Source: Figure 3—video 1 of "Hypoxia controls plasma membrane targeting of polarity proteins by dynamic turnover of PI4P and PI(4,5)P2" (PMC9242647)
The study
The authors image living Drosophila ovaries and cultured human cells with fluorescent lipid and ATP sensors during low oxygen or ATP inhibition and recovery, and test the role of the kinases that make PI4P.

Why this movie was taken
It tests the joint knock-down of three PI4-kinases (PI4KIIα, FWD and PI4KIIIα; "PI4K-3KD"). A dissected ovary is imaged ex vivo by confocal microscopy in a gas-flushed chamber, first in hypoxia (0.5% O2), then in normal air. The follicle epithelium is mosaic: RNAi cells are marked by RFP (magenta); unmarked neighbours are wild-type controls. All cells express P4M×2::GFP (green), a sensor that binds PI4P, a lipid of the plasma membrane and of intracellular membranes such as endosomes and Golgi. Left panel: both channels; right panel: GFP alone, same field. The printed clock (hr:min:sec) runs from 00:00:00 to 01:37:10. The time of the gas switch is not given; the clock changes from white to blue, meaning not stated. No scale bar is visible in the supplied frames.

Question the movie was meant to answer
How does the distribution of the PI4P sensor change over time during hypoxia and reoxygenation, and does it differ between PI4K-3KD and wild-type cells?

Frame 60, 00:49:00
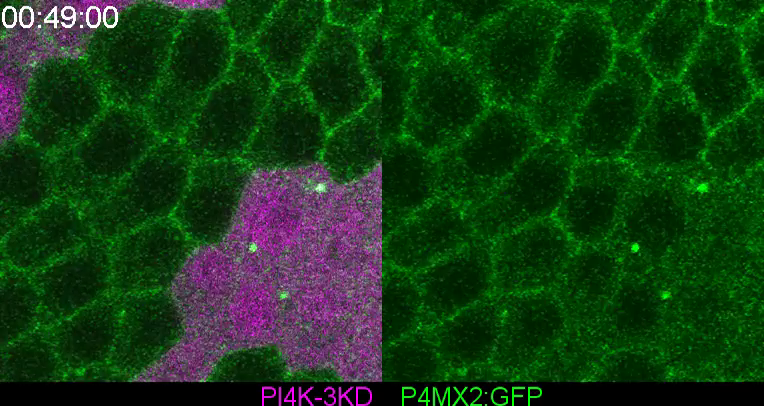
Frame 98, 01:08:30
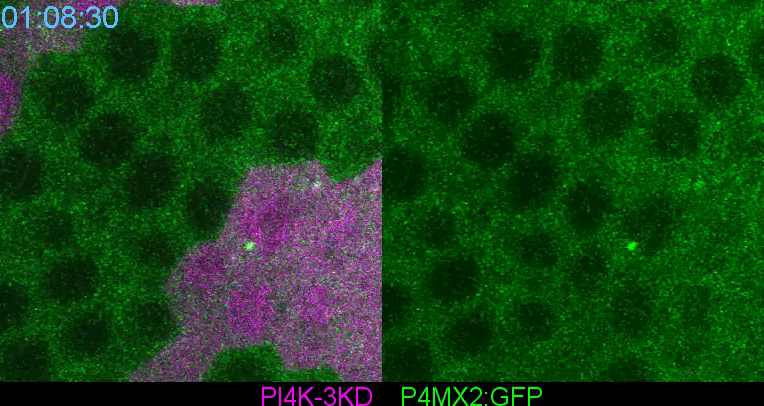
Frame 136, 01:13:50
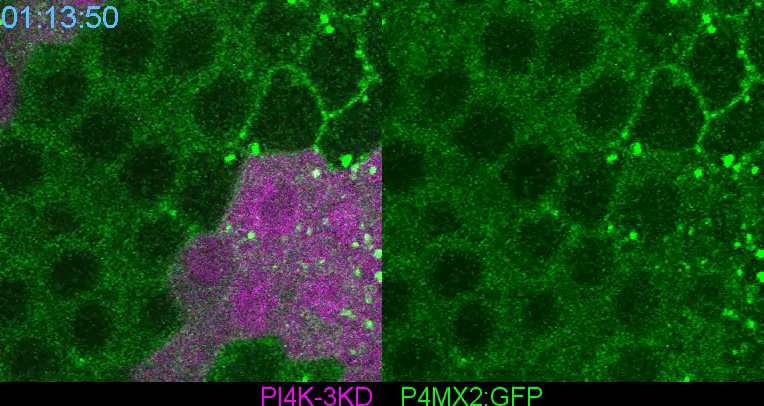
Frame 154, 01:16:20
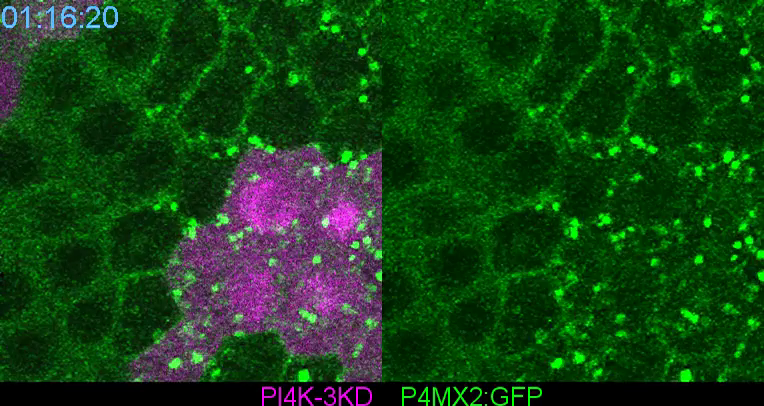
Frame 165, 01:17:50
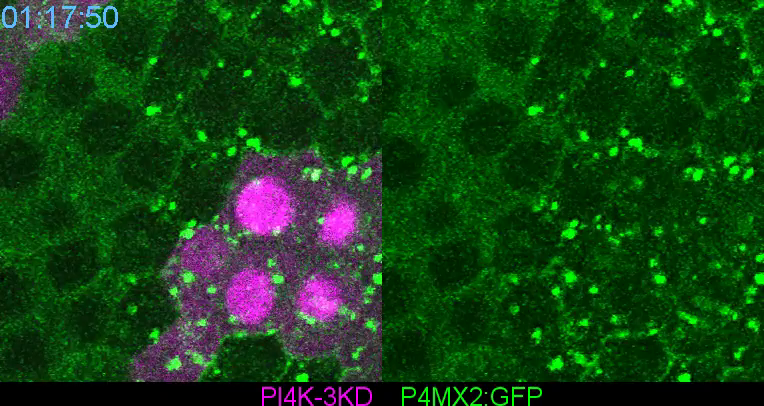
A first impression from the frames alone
Cells that keep surface PI4P longest are the first to regain it. Seen: wild-type cells beyond the upper clone edge keep outlines to about 50-60 min, and the same area shows the fluorescence jump at 67-68 min and the first borders at 70 min. The opposite flank has broken outlines by 49 min and is last to recover (85-95 min). Inference: simple gas diffusion into uniform tissue predicts that the region losing oxygen first also regains it first. The opposite pattern suggests a standing gradient, in which some cells receive more residual oxygen at 0.5% or have more energy reserve or mitochondrial capacity. It would make position a confounder when comparing clones with distant controls, since this clone spans the gradient.

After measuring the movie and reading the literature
Recovery sweeps across tissue; loss barely does
When air returns, cells in this fly egg chamber regain the surface lipid signal in a sweep lasting over 20 minutes, but once each cell is scaled to its own signal all 19 measured cells had lost it within about 4 minutes of each other, so "last to lose, first to regain" is not established here.

First, what fails: the test the claim needs, loss time scaled to each cell and set against recovery time, is not significant in this movie (rho -0.30, p 0.21, n 19), and the causal tests, an oxygen or ATP map and a reversed gas inlet, cannot be run from these files.

Recovery is a front. Wild-type follicle cells switch from diffuse to outlined one after another, from the upper right at 70 min to the lower left at about 95 min; recovery time follows x with rho -0.94 across 19 cells. All five measured knock-down cells clear cytosolic sensor at 75-79 min, before seven wild-type cells on the far flank at 82-95 min. So in this movie position can confound clone comparisons of recovery timing. A directional front is visible in five of five other movies opened, though the position fit is weak in Fig 5 video 2 wild-type cells (R2 0.27).

Loss is different. To the eye, upper-right outlines last longest, and a fixed contrast threshold agrees (rho -0.64). But those cells reach higher peak contrast, which alone gives rho -0.70. Scaled, 19 of 19 cells reach half loss between 42.5 and 46.5 min, and cytosolic rise gives rho -0.12. Two edge cells keep outlines late and do not recover cleanly by the end. Still, two raw-difference measures keep a link after controlling for contrast (-0.53, -0.49), and the interval for half-loss, -0.69 to 0.19, allows a moderate correlation.

Other movies disagree. Fig 1 video 1 shows scaled loss opposing recovery (rho -0.67, 25 cells), with contrast collinear. Fig 1 video 3 shows a strong front with no matching loss order (rho 0.11, 27 cells), and its contrast trend has the opposite sign. Fig 5 video 2 is contradictory: signs change with the measure. The relation holds in one of four movies.

The simplest account is oxygen re-entering from one side, with small, variable ordering during slow depletion. This is inference; the gas path over the oil-mounted ovary is unknown. Tissue that consumes oxygen would in any case be expected to lose last and recover first where supply is best (inference), so the pattern needs no special reserve or mitochondrial difference.

The paper averages boundaries and, in the passages and three figures opened, does not report spatial order. What remains is methodological: compare clone and control cells at the same front position.

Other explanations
(a) Standing oxygen gradient ordering both loss and recovery (reader's view): about 20% as a substantial effect in this movie. FOR: raw measures, graded brightness jump, Fig 1 video 1. AGAINST: near-synchronous scaled loss, two edge counter-examples, no repeat in Fig 1 video 3 or Fig 5 video 2. 
(b) Focus or tilt of the imaging plane setting outline contrast: about 35% as a contributor. FOR: contrast is position-dependent. AGAINST: abrupt cell-by-cell recovery is not a focus effect. Untested; no z data.
(c) Cell-intrinsic energy reserve or mitochondrial capacity: under 10%. AGAINST: recovery follows position. Untested directly.
(d) First out, first back (positive link): not seen in the main movie or Fig 1 video 1, but some Fig 5 video 2 measures lean this way (wild-type quarter-loss vs cytosolic recovery rho 0.59, p 0.04, n 12; RNAi half-loss rho 0.59, p 0.03, n 14). In the same wild-type cells a fixed threshold gives the opposite, rho -0.72, p 0.009, with border timing piled up at the window edge. So that movie is contradictory rather than decisive.

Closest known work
Nearest opened: PMC9242647 (source, passages and three figures): same movies, averaged kinetics; no spatial order found. PMC5608372 (opened by passages): Drosophila embryos in an imposed oxygen gradient with a diffusion-consumption model; position sets response, but different tissue and readout. PMC10095053 (opened by passages): diffusion-consumption profiles in brain slices at steady state, no recovery front. Searches 26, 27, 28, 30, 31, 32 listed nothing closer. Left as new: only the per-cell timing map of a recovery front in this preparation.

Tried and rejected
Tried: half-range, quarter-range, fixed thresholds, raw differences, cytosolic rise; only unscaled ones correlate significantly in the main movie, and the lowest threshold (0.25) does not (rho -0.33, p 0.17). PLC-PH::RFP in Fig 1 video 1, an independent sensor, showed no relation (rho 0.01) but was noisy (half-loss 23.5-51.75 min, not correlated with P4M), so it neither supports nor refutes. Excluded: one edge cell in Fig 1 video 1 (with it, a check gives rho -0.51, p 0.008) and two cells in Fig 1 video 3. Fig 5 video 2 has many recovery times at the window start (79.25 min). A five-movie batch returned nothing. Clocks were interpolated from read time stamps. Not run: reversed gas inlet, oxygen or ATP map, z-stack; none possible from these files.

